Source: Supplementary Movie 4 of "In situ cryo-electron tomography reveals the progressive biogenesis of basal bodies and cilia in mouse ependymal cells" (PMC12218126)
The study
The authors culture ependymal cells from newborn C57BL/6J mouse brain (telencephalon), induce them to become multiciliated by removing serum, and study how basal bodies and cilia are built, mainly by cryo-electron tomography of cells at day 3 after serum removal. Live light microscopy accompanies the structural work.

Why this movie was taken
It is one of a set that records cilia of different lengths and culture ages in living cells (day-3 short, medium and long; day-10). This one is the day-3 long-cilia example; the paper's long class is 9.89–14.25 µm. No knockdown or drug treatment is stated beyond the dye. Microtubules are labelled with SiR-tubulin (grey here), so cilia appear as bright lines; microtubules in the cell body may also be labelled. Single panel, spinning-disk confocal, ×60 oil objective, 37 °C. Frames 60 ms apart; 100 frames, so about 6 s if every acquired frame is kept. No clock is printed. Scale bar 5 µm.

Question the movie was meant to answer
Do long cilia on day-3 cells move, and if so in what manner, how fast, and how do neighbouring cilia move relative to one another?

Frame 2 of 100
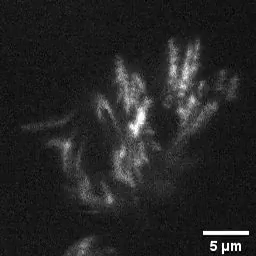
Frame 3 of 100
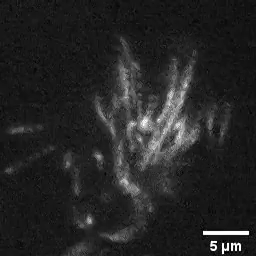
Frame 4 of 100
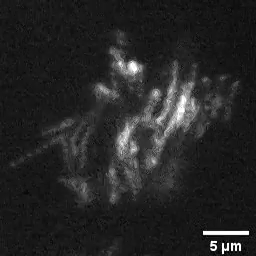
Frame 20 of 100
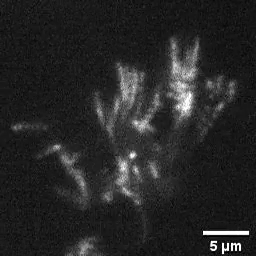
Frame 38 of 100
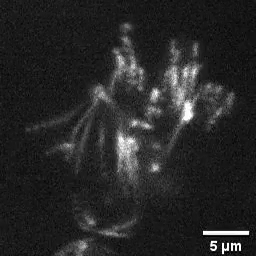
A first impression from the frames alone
Right-hand pair keeps phase with a three-frame clock almost throughout, and its small phase wander reverses instead of accumulating. Seen: in the sheets the pair is far out in frames 2, 17, 20, 23, 26, 29, 32, 38, 68, 71, 74, 77, 80, 83 and 89, all in the same phase of a three-frame cycle. Frames 34-49 and 85-100 of the next phase show nearer ends. Within that next phase the ends start further out (frames 1, 4), come in by roughly 1.5-2 µm (34-49), move out again (55), and are intermediate late (85-100). The kymograph has long runs of bright columns about three frames apart, with a few short or long intervals. Note 6's apparent loss of phase between frames 38 and 55 is also explained by 17 not being a multiple of three. Inference: phase seems bounded over about 30 apparent cycles (twice that or more if aliased). A free, noisy cilium would let phase errors add up, so the pair may be an unusually precise oscillator, be stabilised by its neighbours, or be entrained by something tied to acquisition (illumination, vibration). Caveats: the far-out pose may be near a turning point or the edge of the section, which hides small phase errors, and 60 ms sampling could make the match accidental.

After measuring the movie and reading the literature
Steady three-frame cilium rhythm is probably sampling coincidence
Two neighbouring cilia in one six-second movie of young mouse brain cells return to the same far-out pose every third frame, but most other moving regions in the same view run at different apparent rates, and the pair's small timing drift cannot be told apart from that of an ordinary noisy cilium.

Whether the phase of these cilia is truly held steady cannot be decided from this movie. The deciding tests, faster imaging and a changed frame interval or light dose, need new data. The one test that can be run, restoring against free phase, is not significant for either cilium (P 0.17-0.55) and has low power, 16-55%.

What is seen is sound. In 1 pair over 100 frames, the outer ends are far out in frames 2, 5, 8 and so on, with about 3 pixels of spread. The other two thirds of the frames show a slow excursion: one class moves in by 1.3-2 um in frames 22-49 while the other moves out, and both return. This is a phase shift of a quarter to a third of a cycle that reverses, shared by both cilia (r = 0.81). No frames are repeated.

A microscope clock common to the field is unlikely. Of 18 moving regions in the same frames, 2 lie near one third of the frame rate; six lie at 0.362-0.369 and ten at 0.388-0.479 cycles per frame. By the end the central bundle has gained nearly three cycles on the one-third clock. None of the 3 other cilia movies sits on a three-frame clock, and the day-10 movie is at least as steady at 0.323. The pair's own rate shifts slightly between halves, 0.327 then 0.334.

Evidence the other way: phase variance rises and then falls; the net change is small (P 0.03-0.20); the right cilium's long-lag ratio has P 0.04-0.07; and with higher assumed noise its range would be rare (P 0.01). With fitted-size noise, free oscillators match the range in 4-51% of runs. I put bounded phase at about 18% and coincidence with ordinary noise at about 80%.

The paper shows this movie in Fig. 5d, tracks the left member of the pair and prints 10.0 Hz, above the 8.33 Hz Nyquist limit. The pair could be at 5.6, 11.1 or 22 Hz, and mouse ependymal cilia elsewhere average 34 Hz at 37 C. The text says long cilia tend to beat coordinately; Fig. 1, the supplement and peer review add no phase data.

The nearest known work, in Chlamydomonas, already describes noisy, regular, locked flagella, and zebrafish cilia show frequency patches. What remains is a lead only: differing apparent rates within what looks like one young cell, in one undersampled field with no cell outline. Their cause is untested.

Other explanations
1. Field-wide entrainment by acquisition (light, vibration), about 2%. For: pair rate 0.334-0.336, close to 1/3. Against: 16 of 18 moving regions run at other apparent rates in the same frames; 0 of 3 other movies on 1/3. A clock acting on this pair alone is not strictly excluded; it needs a changed frame interval.
2. Phase truly bounded by the bundle or a very precise oscillator, about 18%. For: turnover of variance, tiny net change, R long-lag ratio. Against: likelihood ratio not significant in either cilium; steps uncorrelated; the pair's rate shifts between halves. L-R locking (r = 0.81) shows mutual locking only. Low power keeps it open.
3. Far-out pose hides phase error: partly right. That class moves about 3 px SD while the others move up to 2 um, but phase from all three classes and from pixels still spans only 0.23-0.33 cycle.
4. Repeated or spliced frames: excluded.
5. Fast beats that only look regular at 60 ms: sharp peak (FWHM 0.015, window limit 0.0144) is against irregular timing, but 5.6, 11.1 and 22 Hz cannot be separated. No exposure time was found.

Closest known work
Nearest: PMC7616081 (opened), Chlamydomonas: measures flagellar rhythmicity and phase noise with a Brownian phase model, frequency-locked pairs, and slow rate fluctuations over hundreds of beats. Same: regular, noisy, locked pair with slow wander. Differs: alga, high-speed, about a thousand beats. Left as new here: only the species and one undersampled pair.
PMC4113993 (opened), Volvox: close flagella lock for thousands of beats, farther ones drift. Differs: two cells, known intrinsic rates.
PMC9940908 (opened), zebrafish nose and brain: beat-frequency patches, with cilia of one cell beating at similar rates. Differs: here several apparent rates lie within what looks like one cell (cell borders not shown).
PMC9178357 (opened): mouse ependymal cilia 34.2 +/- 9 Hz at 37 C; at least 150 fps advised.
PMC7790191: seen in search only; flow alignment of cultured ependymal cilia.

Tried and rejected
Whole-image correlation by lag peaks at multiples of 3 but mixes bundles; replaced by per-region phase. Background intensity as an illumination clock in the main movie: 2% of power at the beat. Medium movie 'background' corner lies near cilia (57% at the beat), so it is no control. Second harmonics cannot resolve the alias because both fold to the same place (reasoning). Raw and detrended ranges are not compared with each other. Likelihood ratio for bounding: not significant, low power. Small or far regions have unstable half-movie rates (for example 0.396 then 0.336 at x 172, y 170) and far-right and lower-left peaks hold only 25-29% of their power, so their exact rates are less certain than those of the pair and central group. The quality factor in the earlier draft was dropped because no published value was opened for comparison.

